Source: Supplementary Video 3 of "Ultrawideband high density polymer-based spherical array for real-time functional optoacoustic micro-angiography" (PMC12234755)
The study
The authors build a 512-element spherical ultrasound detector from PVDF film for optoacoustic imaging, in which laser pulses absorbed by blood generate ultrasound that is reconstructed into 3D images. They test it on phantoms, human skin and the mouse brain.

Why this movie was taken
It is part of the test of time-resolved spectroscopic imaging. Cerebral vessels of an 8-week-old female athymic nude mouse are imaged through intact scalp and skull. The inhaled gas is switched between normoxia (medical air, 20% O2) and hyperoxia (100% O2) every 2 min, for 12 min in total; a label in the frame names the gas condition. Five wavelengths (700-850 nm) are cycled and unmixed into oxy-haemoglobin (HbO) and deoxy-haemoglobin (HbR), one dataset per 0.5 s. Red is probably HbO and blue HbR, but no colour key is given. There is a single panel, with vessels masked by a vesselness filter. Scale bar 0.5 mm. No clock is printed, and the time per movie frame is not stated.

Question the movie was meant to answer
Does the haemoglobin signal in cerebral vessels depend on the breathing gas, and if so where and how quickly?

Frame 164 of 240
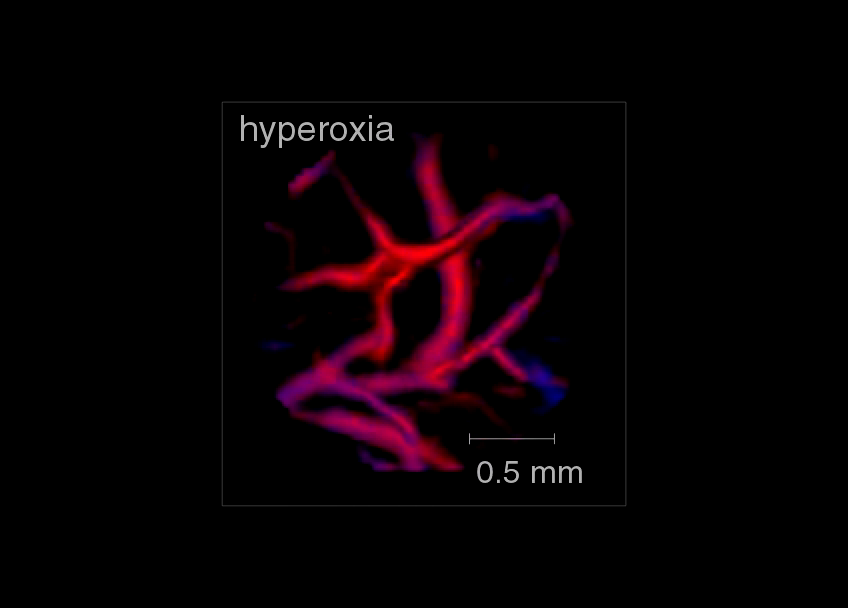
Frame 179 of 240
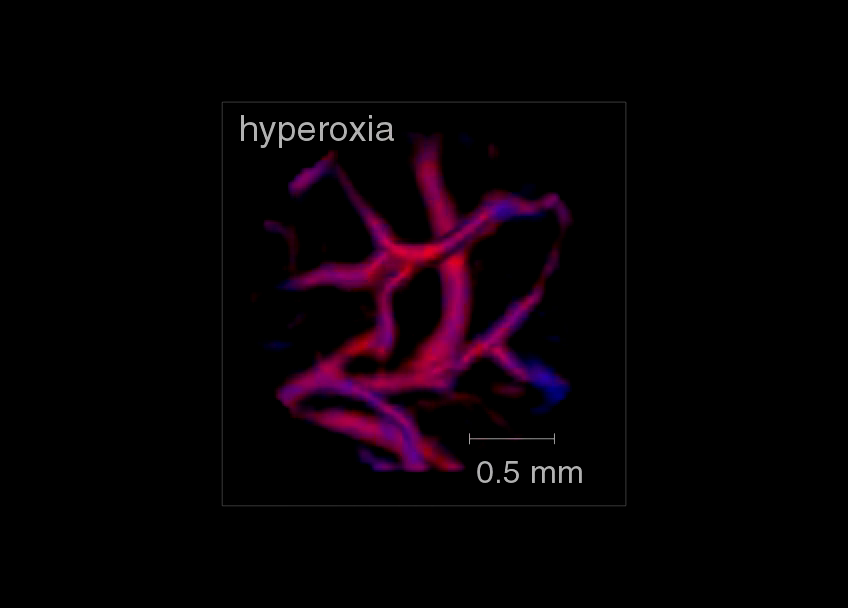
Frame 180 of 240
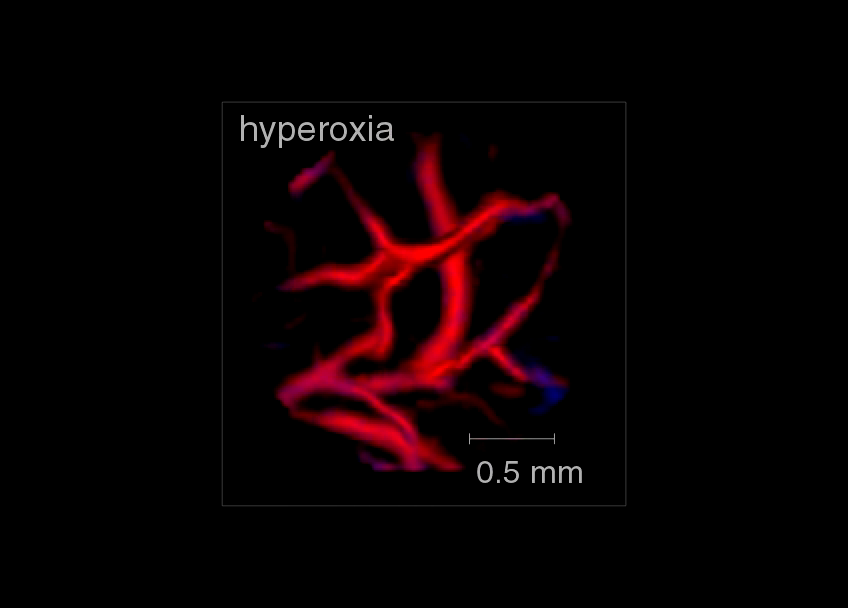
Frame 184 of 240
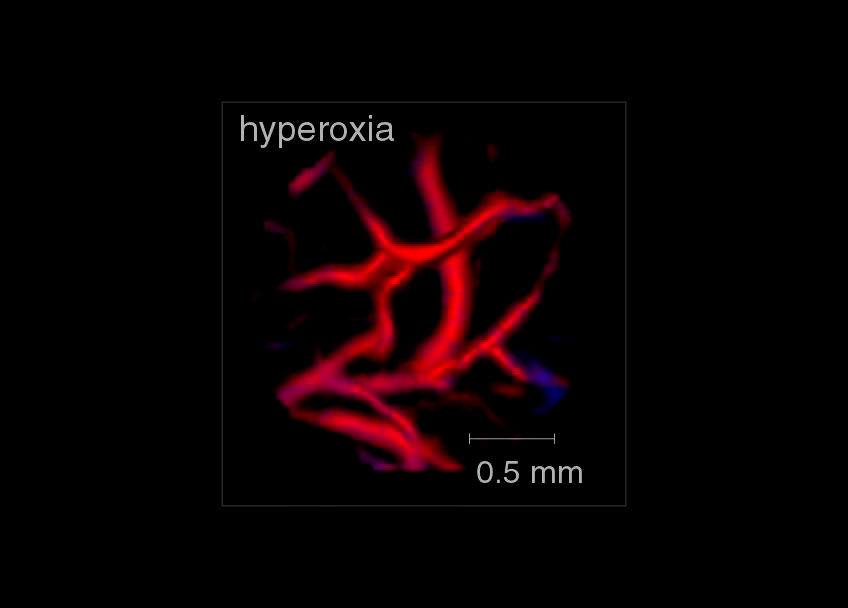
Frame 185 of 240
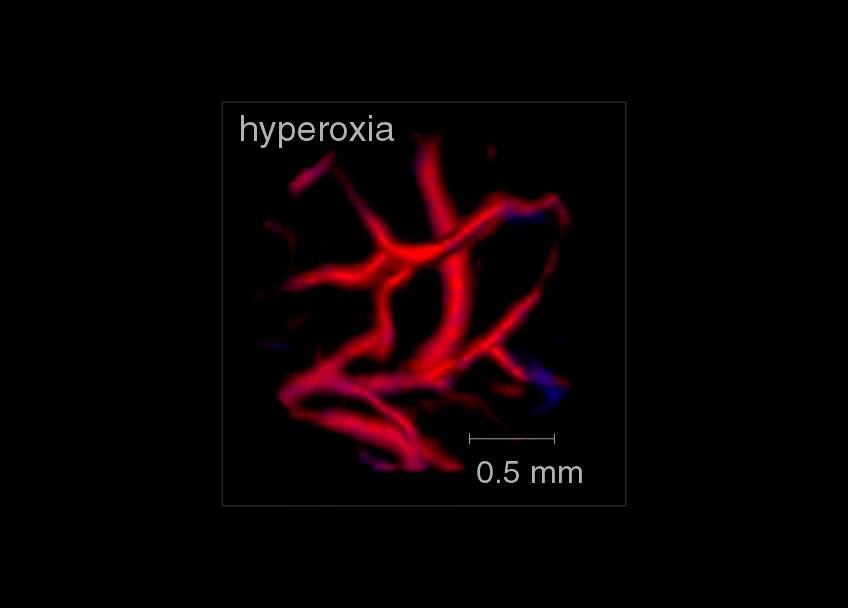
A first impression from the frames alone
Two vessel groups separate by response time, and apparently again by sensitivity to the dips under oxygen. Seen: at frames 151-158 the trunk, link and lowest large vein are HbO-enriched while the side branches, forked vessel and thin overlying vessel remain mixed. At 158 the trunk looks more HbO-weighted than most of the artery, reversing the rank on air. At frames 179 and 234 the late group (artery, forked vessel, thin overlying vessel) again looks most HbR-shifted, while the lowest large vein keeps more HbO. The notes treat the dips as network-wide and do not connect this unevenness with response order. Under air at frame 48 the trunk dips strongly too, so the grouping may be specific to the transition and to oxygen. Known: newly oxygenated blood should reach arteries before the veins they drain into. Inference: the groups may be two depth layers or two beds, for example scalp and cortex, with different supply, flow or spectral bias. Alternatively, the artery/vein labels are partly wrong.

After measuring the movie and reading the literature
Some mouse head vessels take up oxygen later
In the single switch from air to oxygen shown for one mouse, 6 of 6 measured regions of a trunk vessel and its joined large veins began losing deoxygenated blood a few movie frames before 8 of 8 regions of a second, overlying-looking network, but why they differ is untested and the brief colour dips do not divide the vessels in the same clean way.

Newly oxygenated blood should reach arteries before the veins they feed. In the one switch shown, in one mouse, the apparent order is the reverse. The label changes after frame 144; deoxyhaemoglobin (HbR) rises briefly, then falls. By frames 149-158, 6 of 6 regions of trunk, link and large veins held 0.63-0.79 of their air level, while 8 of 8 regions of the presumed artery, branches, forked vessel and thin overlying vessel held 0.89-1.15. Air windows never gave such a contrast. Onset, which a fixed display scale cannot reorder, is 148-150 against 151-161.

The split is less clean than this sounds. The late vessels first rise more (1.13-1.33 against 1.08-1.13), and scaling to that peak narrows the gap to 0.57-0.71 against 0.76-0.87. Clustering of the whole transition without labels assigns 8 of 8 late regions as expected but only 3 of 6 early ones: the lowest vein, left large vein and lower trunk lean late. The veins start with the trunk and finish nearer the late network. By half response all nearly meet.

The dips do not provide an independent second grouping. Late pixels are more affected in 6 of 6 dips tested, including 2 on air. Yet the early trunk dips strongly at 179, and across regions dip size tracks response time at 234 but not at 179. At 48, 159 and 179 it follows ordinary noise sensitivity. Sequential wavelengths and a small apparent shift make brief movement or pulse error likely; this is inference.

The cause is untested. I favour two superimposed beds (about 40%): the late network is drawn over the trunk, and the data were taken through scalp and skull. Depth is not shown, so cortical and scalp cannot be assigned. Unmixing bias or noise sensitivity (30%) is a serious rival because late pixels are also the noisier. Wrong artery/vein labels (20%) would restore normal order and fit the intermediate veins.

Frame time is inferred as 0.5 s by eye from Fig. 4j, giving a lag of about 2-4 s.

The paper plots only volume averages and does not report this order. The nearest paper opened, PMC9684112, reports regional amplitude differences under the same kind of gas switching. What is left as new is an onset difference between networks in one field, seen once. The later switches in the same recording, in 3D, would decide it.

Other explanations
1. Depth- or wavelength-dependent unmixing bias or noise sensitivity (about 30%). FOR: late pixels are the more dip-sensitive in 6 of 6 dips and loading carries a coefficient of 0.24 alongside the group effect; no fluence correction found in the passages read. AGAINST: onset survives monotone rescaling; trunk middle has high loading (0.29) yet 0.70 HbR left; less HbR above should send more 700-760 nm light down and mimic more HbR below, opposite to an early deep fall (inference).
2. Artery/vein labels are wrong: trunk arterial or near supply, redder network venous (about 20%). FOR: arteries-first order restored; veins intermediate between trunk and late network; trunk half-fall before large veins (161 vs 164); branches and trunk similar in air colour (0.52-0.57 vs 0.46-0.51). AGAINST: veins and trunk share onset, 148-150; the main crossing segment is reddest on air (0.74).
3. Disturbance unique to this switch, such as a breathing change (about 5%): air controls cannot exclude it.
4. A true cortical artery lagging its own vein (under 5%): contradicts flow order.

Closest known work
Nearest: PMC9684112 (passages opened). Same: normoxia/hyperoxia switching, five-wavelength optoacoustic unmixing in mouse head, regional time courses, unequal response amplitude (large veins above tissue; 3 mice, 9 cycles), and an HbO decline on change of gas. Differs: amplitude, not onset order, in the passages read.
PMC9110749 (passages opened): vessel-resolved photoacoustic microscopy in hypoxia; arteries and veins separate, immediate fall in both. Differs: hypoxia, amplitude rather than order, different preparation.
PMC11336909 (searched within): no match.
PMC3348501 and PMC7540337 (not opened; openings): scalp contamination of human optical brain signals; a lead only.
Left as new: an onset difference between vessel networks in one field after one oxygen switch, in one mouse.

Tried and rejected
- Dips as an oxygen-specific second grouping: late pixels are also more affected on air in 2 of 2 air dips tested; trunk dips strongly at 179.
- Larger HbR rise as the whole cause: separation narrows but remains after peak scaling.
- Display level: pixels matched for air HbR and monotone-safe onset keep the order.
- Common frame noise as the whole cause: group effect remains.
- Two clean groups by clustering: not supported for 3 of 6 early regions.
- Half-times and fitted time constants: overlap or nearly converge.
- My earlier statement that both sets rise equally before the fall: true for pixel clusters (1.17 each), false for regions.
- Vessel edges look earliest, possibly thresholding; regions follow hand-drawn centre lines.

